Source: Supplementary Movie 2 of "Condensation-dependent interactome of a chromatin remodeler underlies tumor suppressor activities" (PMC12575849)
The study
The authors ask whether human CHD1, a chromatin remodeler often mutated in cancers, forms biomolecular condensates, and what role its disordered regions play. They use purified protein and cells.

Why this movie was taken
It is part of the basic in vitro characterisation of condensates under different salt conditions. There are no cells in the field. Recombinant full-length human CHD1 fused to the yellow fluorescent protein Venus (shown in green), made in insect cells and purified, is diluted in a buffer with a crowding agent (standard droplet buffer: 300 mM NaCl, 5% PEG8000) in a glass-bottom dish and imaged live by confocal microscopy. Green reports where CHD1–Venus is; black is background. The sample is exposed to 1 M NaCl; the exact moment of addition is not stated. Single panel. A clock in seconds is printed in later frames (20 sec in the last); the first frame has no clock. The description gives a 10 nm scale bar, which is implausible for this kind of image, and no bar is visible in the frames checked, so scale is uncertain.

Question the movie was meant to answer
How, if at all, do CHD1–Venus condensates respond to 1 M NaCl, and on what time scale?

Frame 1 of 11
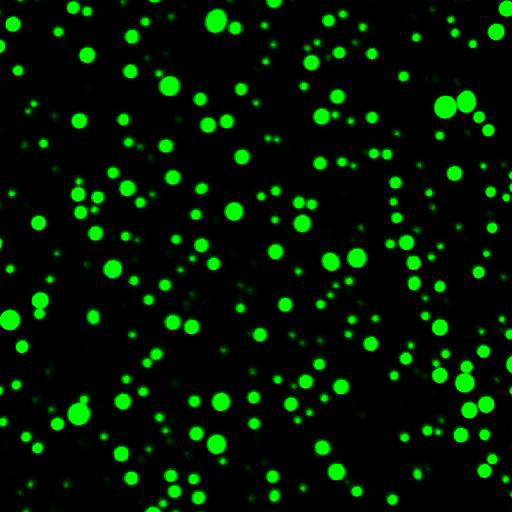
CHD1 is an ATP-driven remodeler that slides and spaces nucleosomes. Its chromodomains, ATPase motor and DNA-binding domain are folded, and they are flanked by long, charge-rich disordered regions. Here the protein has no chromatin to act on, so the movie tests only whether CHD1–Venus molecules hold one another together, with PEG crowding favouring that association.

At this moment the protein has separated into a dense phase and a dilute one. CHD1–Venus is concentrated in well over a hundred discrete bodies, while the solution between them is nearly dark, although a display this close to saturation cannot give true concentrations. The bodies' smooth, round outlines suggest surface tension acting on a liquid-like material rather than irregular aggregation. Their wide range of sizes fits growth by fusion or by uptake of protein, but neither is seen here. Several neighbours touch while staying distinct, so they may be slow to merge, or simply lie side by side. The faintest ones are probably small or out of focus.

No sign of dissolution is visible, so this is probably the state before 1 M NaCl takes effect. If charge attraction holds the condensates together, salt screening should dissolve them; hydrophobic contacts or hardened assemblies should resist.

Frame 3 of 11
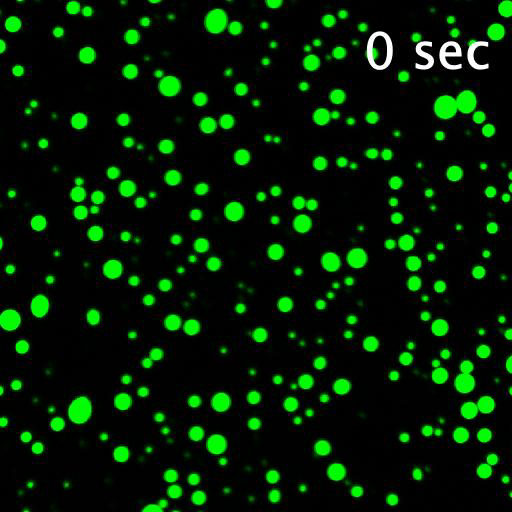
CHD1–Venus condensates are now fusing, direct evidence that the dense phase can flow. Two large condensates have each merged with a small touching neighbour, leaving single oval bodies with no visible neck. Surface tension is probably still pulling them toward spheres, as CHD1 molecules rearrange their weak contacts inside. A smaller condensate has also become slightly elongated where a faint neighbour lay beside it, probably a third merger, and one isolated condensate has gained about two-thirds in area, perhaps by merging with one settling onto it from above the plane. This supports the earlier fusion-growth idea and argues against fully hardened assemblies, though the largest touching pair remains two bodies. Those may be only weakly in contact, or sitting apart on the glass.

A few small condensates have appeared and one medium-sized one is gone after first shifting sideways, while its neighbours held their places, so these more likely drifted in or out of focus than formed or dissolved.

The clock reads 0 sec. Condensates look only about 4% wider, by much the same thin rim at every size, which fits a slight brightness or focus change better than growth, and the surrounding solution is still dark. Salt has had no visible effect yet, and whether zero marks its addition is not stated.

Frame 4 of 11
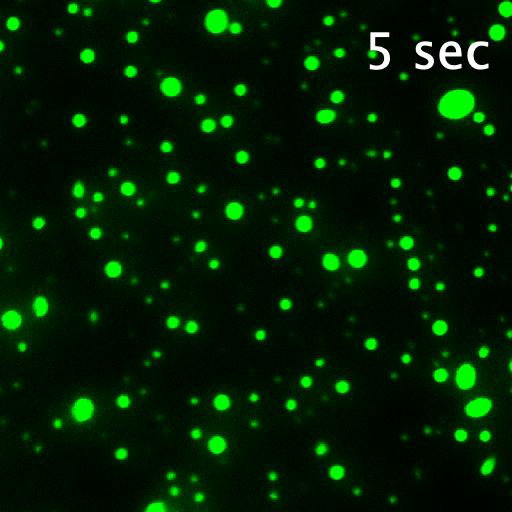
CHD1–Venus condensates are now dissolving, within 5 seconds on the clock. Most of the smallest have faded or vanished and medium ones have shrunk in place, while the largest have barely changed. The surrounding solution has brightened everywhere, most clearly as haze around some large condensates, so CHD1 is probably leaving their surfaces faster than it diffuses away. That small bodies go first is expected, since they have more surface for their volume. Large condensates still in focus and a brighter solution argue against focus drift. The likely cause is salt screening the charge attractions between CHD1 molecules, though the addition may also dilute protein and PEG.

Fusion continues alongside this loss: the largest touching pair has become one oval body, and at least five other touching pairs have also merged. The largest pair was therefore not too hardened to fuse. Salt may be loosening contacts inside and making the dense phase more fluid, but these neighbours were already touching and may simply have merged in their own time. Mixing flow is a weaker explanation, because the unfused condensates have hardly moved.

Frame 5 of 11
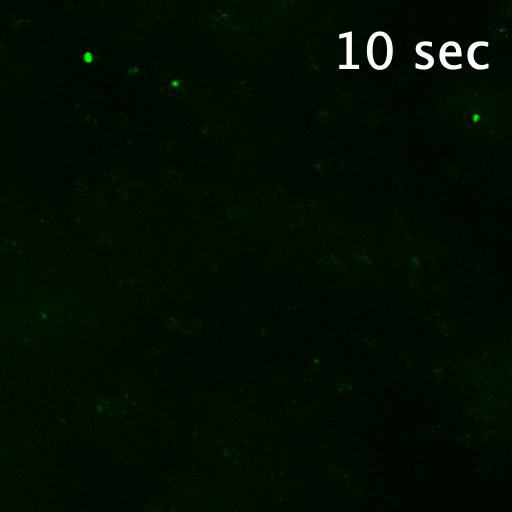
CHD1–Venus condensates have almost all disappeared between 5 and 10 seconds, including the largest, which had barely changed before. Such an abrupt loss suggests that salt crossed the threshold above which CHD1 no longer separates from solution, probably by screening the charge attractions between molecules. The solution far from any condensate is still about as bright as at 5 seconds, much brighter than at 0 seconds, so released CHD1 probably remains dispersed in it. The sharp haze has flattened, but a weak, broad cloud still marks where the largest bodies sat. These clouds suggest that the largest condensates dissolved last and in place, with their protein still spreading, rather than being swept away whole.

Faint patches also remain where many condensates sat, including the former side-by-side pair, either protein left adsorbed on the glass or the last dissolving material. These footprints argue against a simple focus shift.

A few bright specks persist at or near former condensates, but not specifically where the largest were. Size alone therefore does not decide what survives; the specks may be last remnants or a salt-resistant, aggregated fraction. Dilution of protein and PEG may also have contributed.

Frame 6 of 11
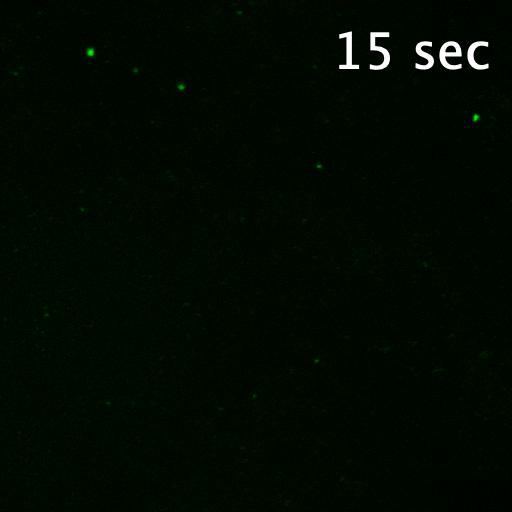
CHD1–Venus stays dissolved at 15 seconds, and what it released is now dispersing. The signal in the open solution has fallen by about 30% since 10 seconds, and the clouds over the largest former condensates have flattened out, probably as protein mixes into the larger volume above the plane. A fixed speck keeps its brightness, so bleaching does not explain this. Most of the faint patches left at former condensate sites have also faded, and no new large condensates have formed. The condensate-free state has therefore lasted at least 5 seconds, as expected if salt and dilution keep CHD1 below its threshold for phase separation. The rapid fading suggests that most patch material was weakly held residue or the last dissolving protein, with at most a thin film adsorbed on the glass.

The brightest specks persist. One is unmoved and little changed, so it is probably stuck to the glass, while two others have shifted slightly in different directions, which suggests loose attachment rather than stage drift. One faint patch now appears as a compact point, either a small remnant left as the surrounding protein dispersed or one coming into focus. Survival of these specks fits a minor salt-resistant, perhaps aggregated fraction, but slow dissolution remains possible, since one of the brightest looks somewhat smaller.

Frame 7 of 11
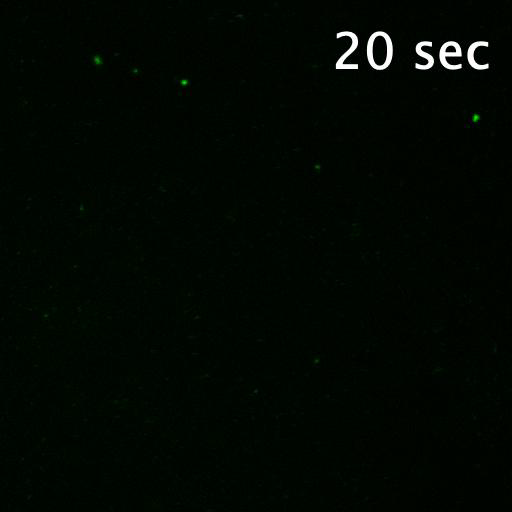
CHD1–Venus remains dissolved at 20 seconds, with no condensates re-forming since the collapse seen by 10 seconds. Salt and dilution therefore still seem to hold the protein below its phase-separation threshold. The open solution has dimmed by roughly another fifth, less than in the previous 5 seconds, as expected if released protein is still spreading but its gradients are running down. It remains brighter than at 0 seconds.

The brightest fixed speck is unchanged, and a few fainter ones also hold their places, as expected for protein stuck to the glass. The two mobile specks have shifted again, in different directions, while a dim one between them stayed put, so they are probably loosely tethered or jostled by Brownian motion. One of these movers has dimmed and the other has become brighter and more compact. Such opposite changes fit small movements through the focal plane better than steady dissolution, so apparent shrinkage of a single speck is weak evidence for slow dissolving. Several of the faintest specks are gone, either dissolved or out of focus. The persistent few still fit a minor salt-resistant, perhaps aggregated fraction, though 10 seconds is too short to exclude slow loss.

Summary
CHD1–Venus molecules, without chromatin, hold one another in a dense, protein-rich phase, helped by PEG crowding. At 0 s this phase forms over two hundred round condensates in a nearly dark solution. Several touching neighbours fused into oval bodies just before 0 s, so the dense phase can flow, although other touching pairs stayed separate. By 5 s most of the smallest condensates had faded or vanished, medium ones had shrunk, the solution had brightened and haze surrounded some large ones, as expected if CHD1 was leaving their surfaces. At least six more pairs, including the largest, had also fused. By 10 s nearly all condensates were gone, leaving faint patches, a few bright specks, weak clouds where the largest bodies had been, and a solution still as bright as at 5 s. The solution then dimmed by nearly two-thirds by 40 s, with a time constant of about 7 s, probably as released protein mixed into a larger volume; a fixed speck lost only about a tenth of its signal, so bleaching is a minor part. No condensates re-formed by 40 s. The likely mechanism is salt screening of charge attractions between CHD1 molecules, raising the concentration needed for phase separation.

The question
CHD1–Venus condensates are lost within about 10 s on the movie's clock: intact at 0 s (frame 3), partly dissolved at 5 s (frame 4), almost absent at 10 s (frame 5), and still absent through 40 s (frames 6 to 11). The description calls the response deformation; the ovals seen come from fusion, and the main response is dissolution. The movie answers clearly that they disappear and how fast, to within the 5 s sampling. Shrinkage in place, the brightened solution and the clouds over the largest sites favour dissolution over bodies being carried away. It answers only partly that salt is the cause, because the moment of addition and the local salt concentration are unknown, and dilution of protein and PEG could contribute. A matched addition of standard droplet buffer would separate these. Reversibility is not tested.

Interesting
First, a few CHD1–Venus specks outlast the collapse. The brightest fixed one and some fainter fixed ones last to 40 s, while the two bright mobile ones flicker and are lost or nearly lost by then, which fits movement out of focus or slow dissolving. The fixed specks could be a salt-resistant, aggregated fraction, or protein stuck to the glass. Confidence is high that they persist, low about why. Longer imaging, photobleaching recovery, passivated glass and centrifuged protein would help.

Second, the largest touching pair stayed separate until 0 s but had fused by 5 s, along with at least five other pairs, against about three fusions in the frame interval before. Partial screening may make the dense phase more fluid before it dissolves. Confidence is low: in the paper's fusion movie (Supplementary Movie 3), where no added salt is described, two condensates also merge within 5 s, then relax only slowly and are still oval at 45 s. Fusion at this speed therefore need not involve extra salt. Fusion times for matched sizes, and photobleaching recovery at stepped salt, would test this.

Third, condensates exist at 300 mM NaCl, already above typical physiological ionic strength, yet vanish here. Contacts may be unusually strong charge interactions, or rely on PEG and other contacts. In other work FUS condensates are absent at 500 mM KCl but return at 2.7 M through hydrophobic and non-ionic contacts (PMC7889641), so loss at 1 M does not exclude such contacts. Confidence is moderate. Salt and PEG titrations, extended above 2 M, with charge-altered disordered regions would distinguish them.

